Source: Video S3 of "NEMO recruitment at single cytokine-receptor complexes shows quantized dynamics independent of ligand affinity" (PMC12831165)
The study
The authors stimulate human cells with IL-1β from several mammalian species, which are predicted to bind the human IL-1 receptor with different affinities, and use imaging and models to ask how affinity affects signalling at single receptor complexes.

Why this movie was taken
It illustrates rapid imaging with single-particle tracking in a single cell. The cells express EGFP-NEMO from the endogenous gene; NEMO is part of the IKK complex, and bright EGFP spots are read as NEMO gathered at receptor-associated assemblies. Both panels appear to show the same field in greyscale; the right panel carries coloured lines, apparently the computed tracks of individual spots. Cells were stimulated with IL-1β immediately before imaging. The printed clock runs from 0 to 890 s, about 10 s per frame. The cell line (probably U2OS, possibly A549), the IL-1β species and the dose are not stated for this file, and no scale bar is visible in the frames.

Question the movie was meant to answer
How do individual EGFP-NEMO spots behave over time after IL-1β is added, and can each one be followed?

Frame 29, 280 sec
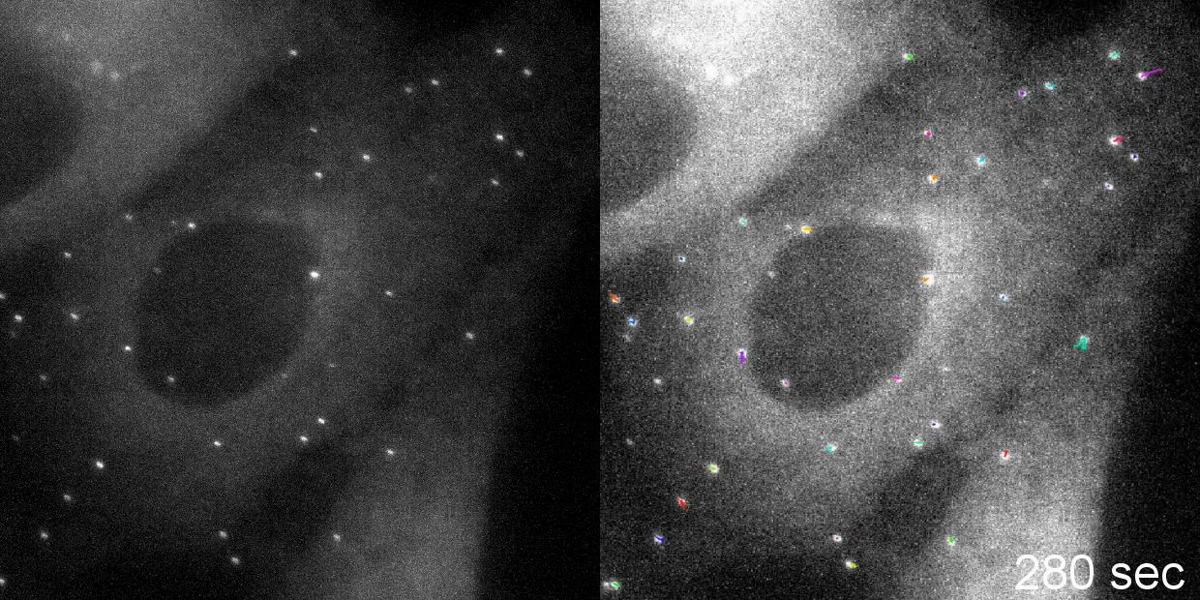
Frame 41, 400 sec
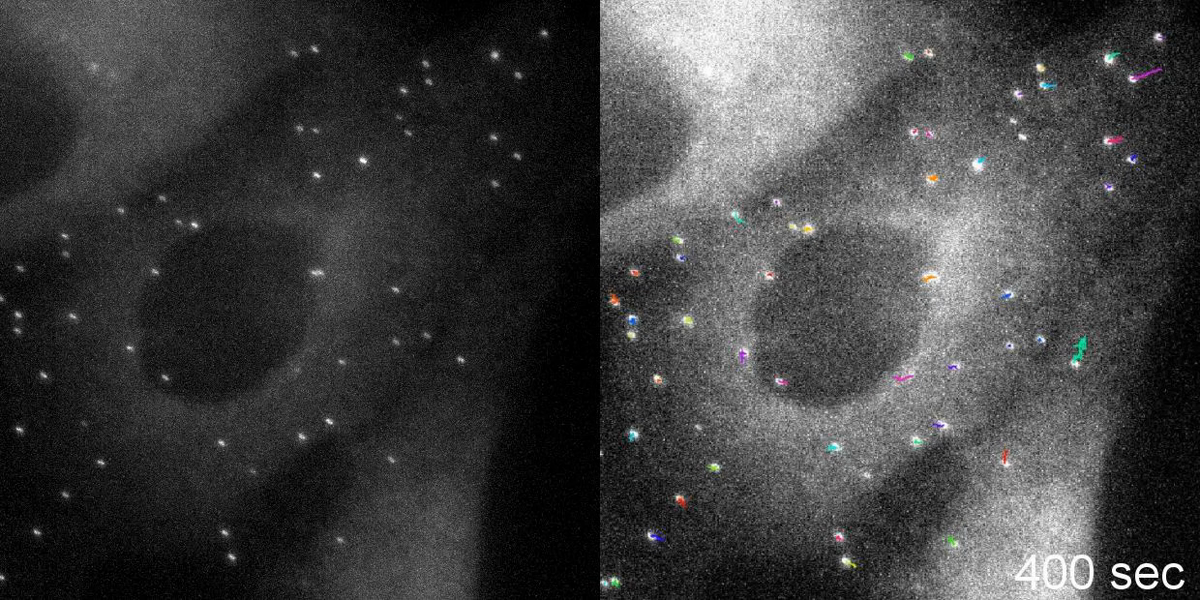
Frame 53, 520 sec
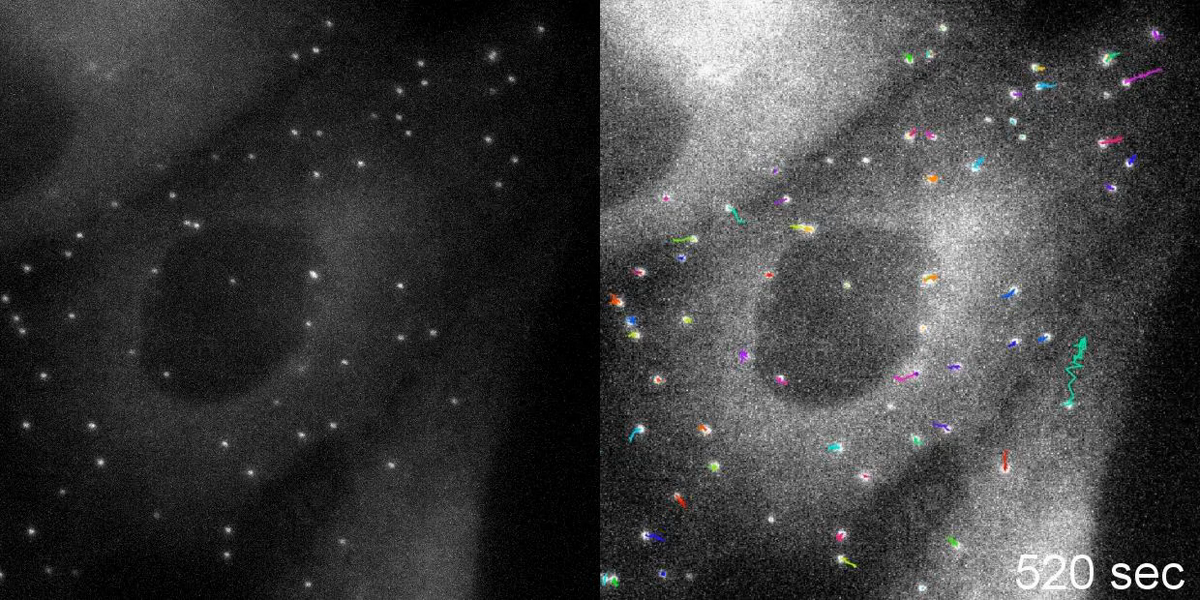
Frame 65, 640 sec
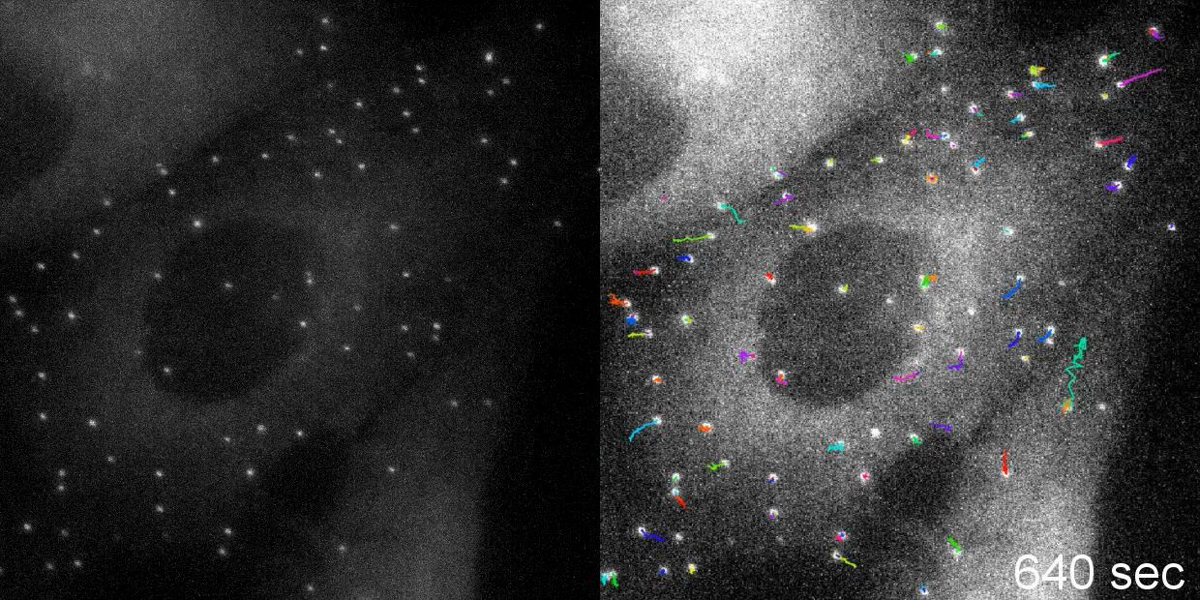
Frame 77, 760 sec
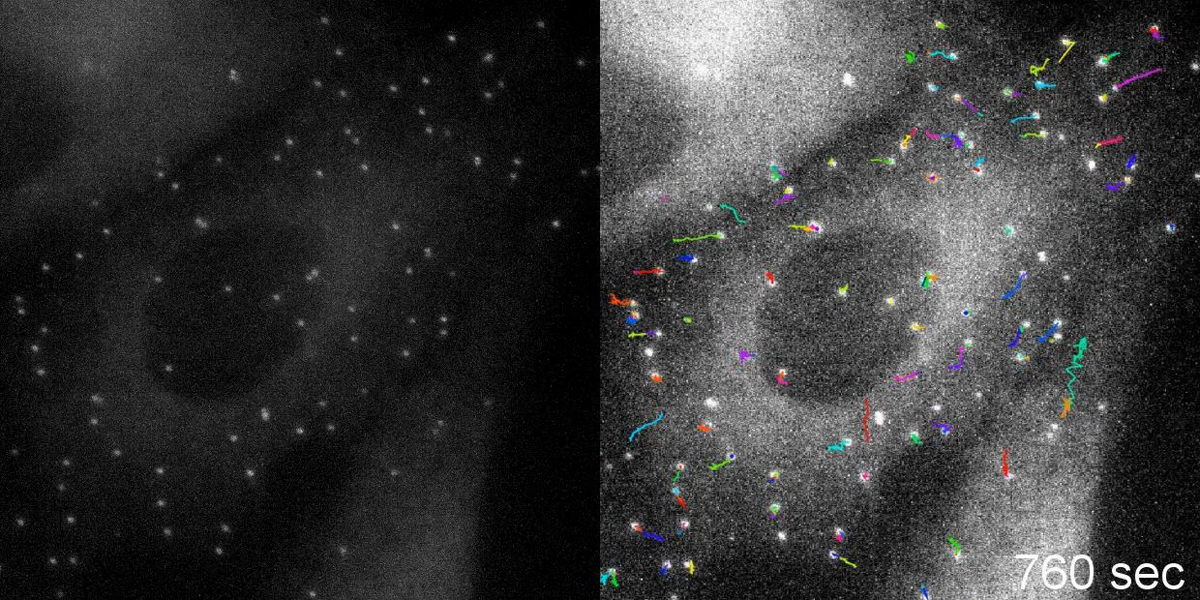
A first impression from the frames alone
Neighbouring assemblies glide steadily in opposite directions and pass each other. Seen: one NEMO spot present from about 250 s creeps outward from near the upper-left nuclear rim by roughly a fifth of the nuclear width by about 830 s. A second spot, starting further out, creeps inward by roughly a third of the nuclear width from about 350 s to the end. They draw level near 680 s, separated by much less than a nuclear radius, and continue past each other, while a third spot below them stays fixed for minutes. The motion is smooth and slow, unlike the sudden late jumps. Inference: drift, stage motion or whole-cell retraction cannot move neighbours in opposite directions, so the 'nearly fixed' class probably contains at least two mechanical populations. These could be assemblies on the upper and lower plasma membranes, which are overlaid in one image, or assemblies coupled to different cortical or adhesion structures. Receptor assemblies might then act as markers of separate cortical flows, and membrane side could affect their lifetime.

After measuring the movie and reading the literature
Neighbouring signalling spots glide past each other
In one movie of an IL-1-stimulated cell, bright NEMO spots glide smoothly for minutes and two close neighbours pass each other in opposite directions, which drift cannot explain but overlapping cells or stacked membranes might.

What is missing comes first: this is one movie and one focal cell, with no depth information, no membrane or actin marker, and no second movie fast enough to repeat the measurement. The cause is therefore untested.

The observation itself is sound. Full-rate tracking of the plain left panel follows the outward spot in every frame from 22 to 90 and the inward spot from 31 to 90. Each travels about 56 px, a third of the nuclear width. They are level at 660-700 s, 28 px apart, and then separate. Both move in a directed way. The third, 'fixed' spot later moves 14 px. Drift is excluded: the mean velocity of 82 tracks is close to zero, while 42 of them glide faster than 0.35 px per frame.

The reader's step from this pair to two mechanical populations is only partly supported. Of 56 moving pairs that come close, 18 are opposed, but shuffling directions among the spots gives 16; away from the neighbouring cell it is 11 of 40 against 9.9. Directions are mixed, then, without evidence of two organised streams. Patchy flow in one cortex, or vesicle transport, would look similar.

One measurement does favour layers. Spot width falls with outward velocity: rho -0.46 across 60 isolated spots after allowing for position and brightness, -0.37 in the lower field where the idea was not formed (p=0.019), and -0.55 in 50 spots away from the neighbour. A depth difference could cause this, and the paper collected eight-plane stacks, although no projection step is stated. Yet within opposed pairs the more outward spot is narrower in only 12 of 18, and the named pair shows the reverse. Outward and slow spots do not differ.

For the named pair, two overlapping cells is the simplest layered account, at about 40%. The outward spot ends on the brighter neighbour's margin and heads into that cell, as do two spots already there. Against it, the spot starts well outside the visible margin, which hardly moves.

The other two movies, at 3-min intervals, cannot test this.

The paper prints these tracks in Figure 4B but analyses only intensity; Figure 2 and Figure S4 add nothing on motion. The nearest paper opened, on T-cell receptor clusters, already shows coexisting inward and outward motion, and IL-1 Myddosomes are known to be mobile and tethered. What is left is a new example: minutes-long opposed gliding of NEMO spots in one adherent-cell movie. Whether membrane side affects signalling lifetime is untested.

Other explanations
- Chain of different spots: below 2%. No missing frames, small steps, authors' tracks agree.
- Stage or whole-cell drift as sole cause: below 2%.
- Shear or heterogeneous flow within one cortex around adhesions or stress fibres: about 15%. The chance-level opposed-pair count fits patchy directions as well as two layers. No actin channel.
- Opposite transport of vesicles or internalised receptors along microtubules: about 15%. Slow steady speeds (median 0.37 px per frame) argue mildly against; no marker excludes it.
- One-layer centripetal flow: could carry the inward spot and most left-side spots, but cannot explain the outward one or the 11 opposed pairs far from the border; about 3% as a full account.
- Width-direction link from position-dependent blur, compression or true size: reduced by position regression, not excluded.

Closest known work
NEAREST OPENED: PMC12936205 (passages). T-cell receptor microclusters move inward and outward at similar speeds; about 40% of motile ones go outward, with actin waves alongside retrograde flow. Same: receptor assemblies with coexisting opposed directed motion. Differs: T-cell synapse, tested actin driver.
- PMC10561168 (opened, passages): IL-1R Myddosome puncta are membrane-tethered, move and coalesce on supported bilayers. Same pathway and mobile puncta. Differs: MyD88 puncta; no opposed neighbours or membrane side in the passages read.
- PMC9889916 (opened, passages): NEMO droplets mobile and fusing in vitro; no directed cell motion in the passages read.
- PMC2518865 and PMC5299216 (abstracts only): rearward transport of surface-bound virus or beads by actin-rich structures.

LEFT AS NEW: minutes-long, opposed gliding of NEMO assemblies after IL-1 in one adherent-cell movie, and a width-direction link of untested cause.

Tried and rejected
- Broken chains and drift: rejected.
- Two-stream field from pair directions: not supported. Opposed pairs 18 of 56, chance 16.0; far from the border 11 of 40, chance 9.9. An earlier count of 15 opposed among 54 pairs, chosen by mean position, had no opposed-pair null; its mean cosine 0.22 was inside the shuffled range.
- Width differing with speed: none (2.16 moving, 2.22 still; rho 0.03).
- Width within opposed pairs: 12 of 18 in the predicted direction, named pair reversed.
- Neighbour-edge retraction as sole cause: edge moves little and noisily after masking spots.
- Other movies: first chain test had too short a step; repeated with a thinned-movie control.
- A check was a failed script.
- Lifetime against membrane side: not testable without z.

